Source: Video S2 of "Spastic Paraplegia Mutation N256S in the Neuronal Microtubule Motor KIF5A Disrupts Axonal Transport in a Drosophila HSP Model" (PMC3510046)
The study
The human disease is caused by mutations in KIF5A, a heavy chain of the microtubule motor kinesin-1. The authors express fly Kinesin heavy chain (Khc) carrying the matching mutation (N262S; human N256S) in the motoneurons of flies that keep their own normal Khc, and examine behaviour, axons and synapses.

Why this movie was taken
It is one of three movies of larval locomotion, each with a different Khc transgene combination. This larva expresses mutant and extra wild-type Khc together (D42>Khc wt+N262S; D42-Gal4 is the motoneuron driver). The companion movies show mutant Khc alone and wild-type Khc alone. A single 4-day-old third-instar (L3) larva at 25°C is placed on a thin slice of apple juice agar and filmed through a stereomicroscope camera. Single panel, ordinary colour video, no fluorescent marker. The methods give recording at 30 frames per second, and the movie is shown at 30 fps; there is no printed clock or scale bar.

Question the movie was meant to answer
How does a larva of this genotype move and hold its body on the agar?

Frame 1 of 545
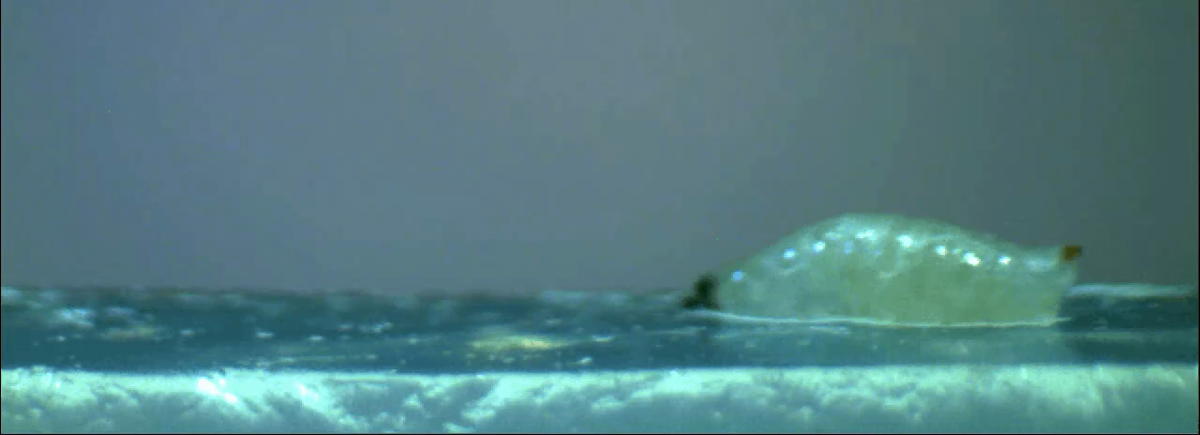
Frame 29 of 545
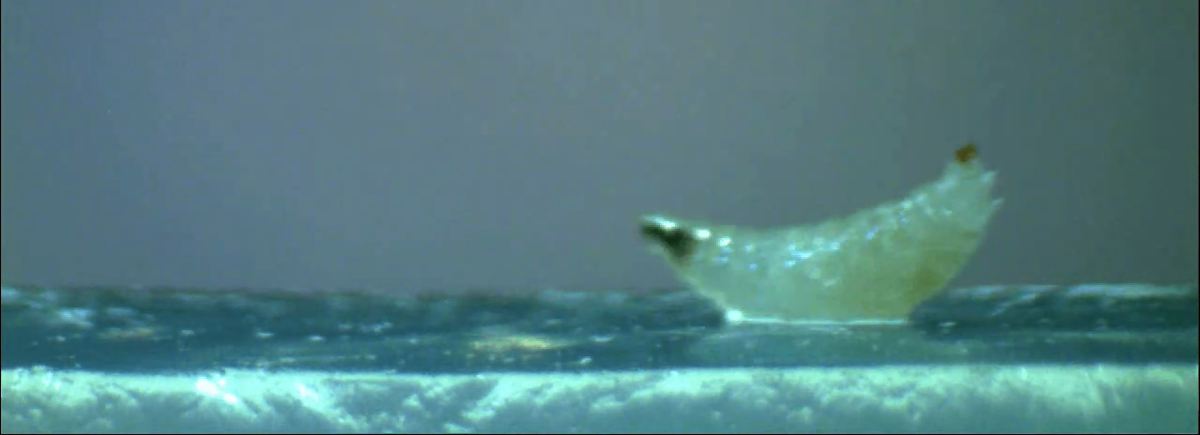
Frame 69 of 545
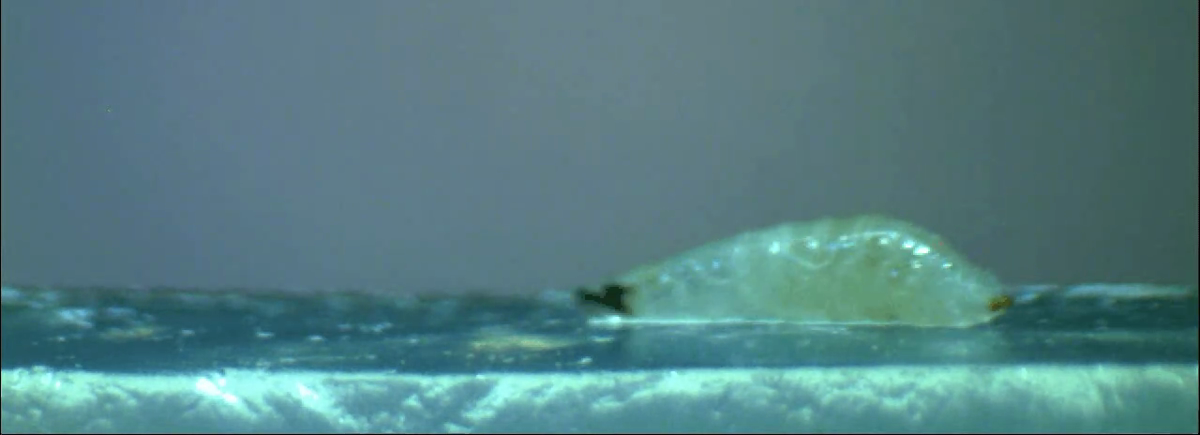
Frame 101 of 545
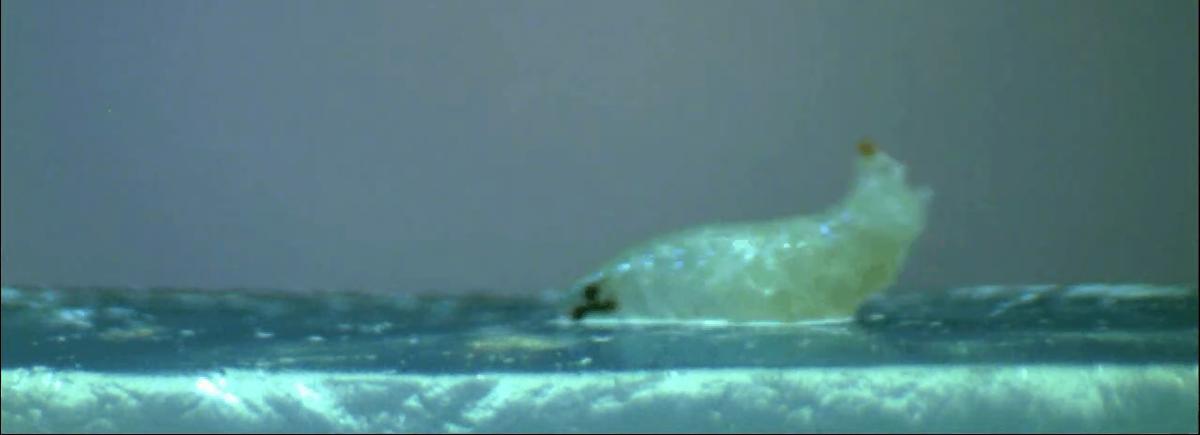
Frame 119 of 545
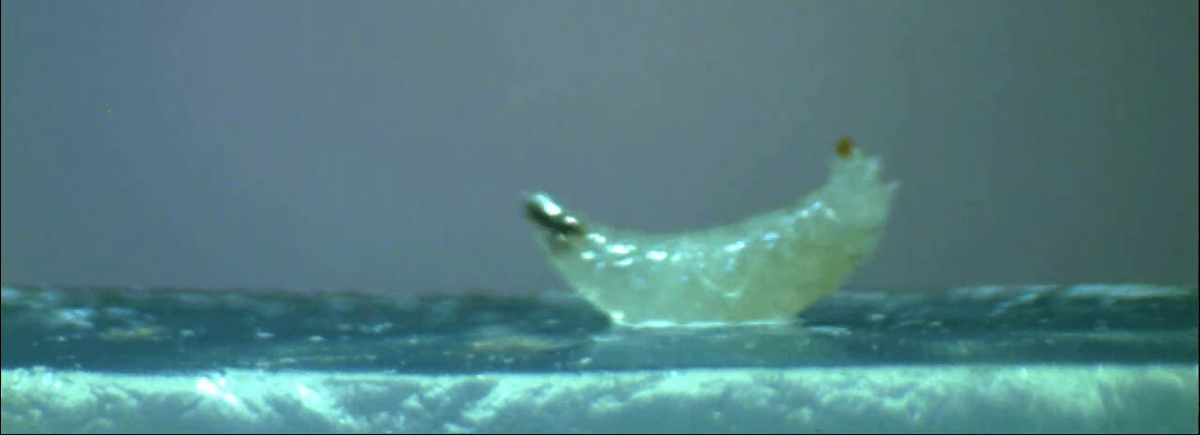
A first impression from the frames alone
The tail flip is phase-locked to the stride and fully reversible. Seen: the tail is grounded or nearly so at frames 78, 155, 265, 327 and 431, and steeply raised at 16, 109, 187, 237, 293, 355, 405, 467 and 513, while the larva keeps advancing. Established: kinesin-1 loss causes tail flipping, attributed to posterior ventral weakness. Inference: the imbalance appears only when posterior segments contract, so the phenotype is better described as an active dorsal bias within each stride than as tonic tail paralysis. A single snapshot could score this animal as normal or as a strong flipper.

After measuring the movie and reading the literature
Mutant larva's tail flips once every crawling stride
In this one fly larva with an impaired nerve-transport motor, the tail swings high off the agar and comes back down once in every crawling stride, a rhythmic tail elevation already known in print for this motor.

Two tests come first because they are missing: this larva never pauses, so its resting tail angle is unknown, and dorsal and ventral muscle activity in the last segments was not measured. The mechanism is therefore inference.

A fly larva crawls by sending a wave of contraction from tail to head. In larvae short of kinesin-1, which carries cargo down motor axons, the rear flips up. The first reader proposed that here the flip is tied to the stride and fully reversible.

In this one larva that is right. The tail tip makes nine lifts, each to 0.35-0.46 of a body length, and all nine come down again. The independent check is the head: in six of six strides with the head in view, the tail peaks just before the head lifts, and tail-head locking of 0.79 exceeds shuffled cycles (p=0.003). The movie renews its image only every fourth frame or so, so the lead is one or two images, but cycles of 50-90 frames are safe.

The wild-type Khc larva also lifts its tail, by 2-6% of its length against 26-39% here. Its lift occurs once per stride in eight of eight strides at one threshold, less cleanly at others. The timing differs: its tail is lowest at 0.34 of the cycle, while here it is lowest at 0.64. So I do not claim a simple enlargement of the normal step. The mutant-only larva hardly moves its tail, which agrees with a need for contraction, but it is one paralysed animal.

Weak ventral muscles with working dorsal ones would explain the lift and return. The paper shows smaller ventral nerve-muscle junctions in A5 and not A2 in this genotype. Against this, ventral muscle 6 in A4 responds with near-normal size and a longer time course, which leaves room for slow relaxation. Loss of grip under the rear may add to it. Extra dorsal drive is not shown.

The source paper names tail flipping and prints one raised still, with no phase or amplitude found. The nearest paper opened already describes rhythmic tail elevation from ventral posterior paralysis in kinesin-1 larvae; another scores the angle during crawling. The contrast with tonic paralysis is thus one the literature does not need. The snapshot worry is real in numbers, with the tail low 31% of the time.

What is left is a within-larva link between flip size and stride duration (rho 0.92, n=8), strongly confounded with time though it survives two checks. Verdict: real, known in kind, low novelty.

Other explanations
1. Prolonged contraction or late relaxation of the rear. For: the longer evoked response in this genotype (Fig 10C); larger flips in longer strides (rho 0.92, n=8); the tail comes down later in the cycle than in the wild-type Khc larva (low at 0.64 versus 0.34). Against: a half-width change of some tens of ms is short beside a stride; slow relaxation alone does not say why bending is dorsal. About 14% as main cause.
2. Failed ventral anchoring, so shortening levers the rear up passively. For: contact falls to 48-65%. Against: the rear curls upward. Contact loss may equally be a result of the lift. About 12%.
3. Normal crawling posture. Against: control amplitude 2-6% versus 26-39%, one larva each. Below 2%.
4. Tonic raising. Against: low in every cycle; resting state untested. Below 2%.
5. Video artefact. Against: each cycle spans about 12-22 distinct images and repeats nine times. Below 1%.

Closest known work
Nearest: PMC3762770 (opened): reduced kinesin-1 gives 'a rhythmic elevation of the tail due to paralysis of muscles in ventral posterior segments'. Same motor, rhythm and mechanism. Left as new: only numbers for phase, amplitude and contact in one larva.
PMC3694009 (opened): stathmin mutants; flip scored as above or below 40 degrees 'when crawling', at least 100 larvae per genotype. Same phenotype, scored on moving larvae; no stride phase.
PMC6176938 (opened): Arl8 mutants, posterior paralysis with tail flipping, likened to kinesin-1, dynein and dynactin mutants.
PMC9199175 (opened): normal crawling, head and tail coupled as the wave reaches the head. No flip.
PMC11265794 (passages opened): in normal larvae a tripod at the terminal segment plants before forward waves and is removed as the wave begins. No flip.
PMC4134223 (opened): no tail-flip description. PMC1207603, tried from memory as Hurd and Saxton 1996, was not available.

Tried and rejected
Withdrawn after rechecking: that the flip is the normal lift at the same phase (a check came out against it); that the rear contact 'slides' back (it is re-planting of the lifted rear, visible); that the minimum outline length proves contraction (not independent of the curl). The '9 lifts in 9 strides' count defines strides by the tail itself; independent support is the 6 of 6 strides with a visible head. A first shuffle test in a check was never completed; a check replaces it. Control height-versus-speed phase locking by Hilbert phase was only 0.29; event phase gave R 0.97 for peaks but 0.72 for lows, so control locking is real for peaks and looser for lows, and one-per-stride depends on threshold. Background outlines included reflections and clipped the tail, so rows 306-314 were used for contact. Global-colour control tracking failed and was redone locally. The control body length of 480 px used in checks was an eye estimate; a check measured 513 px. No rest period exists in the main movie. Searches found no paper on tail angle against stride phase.

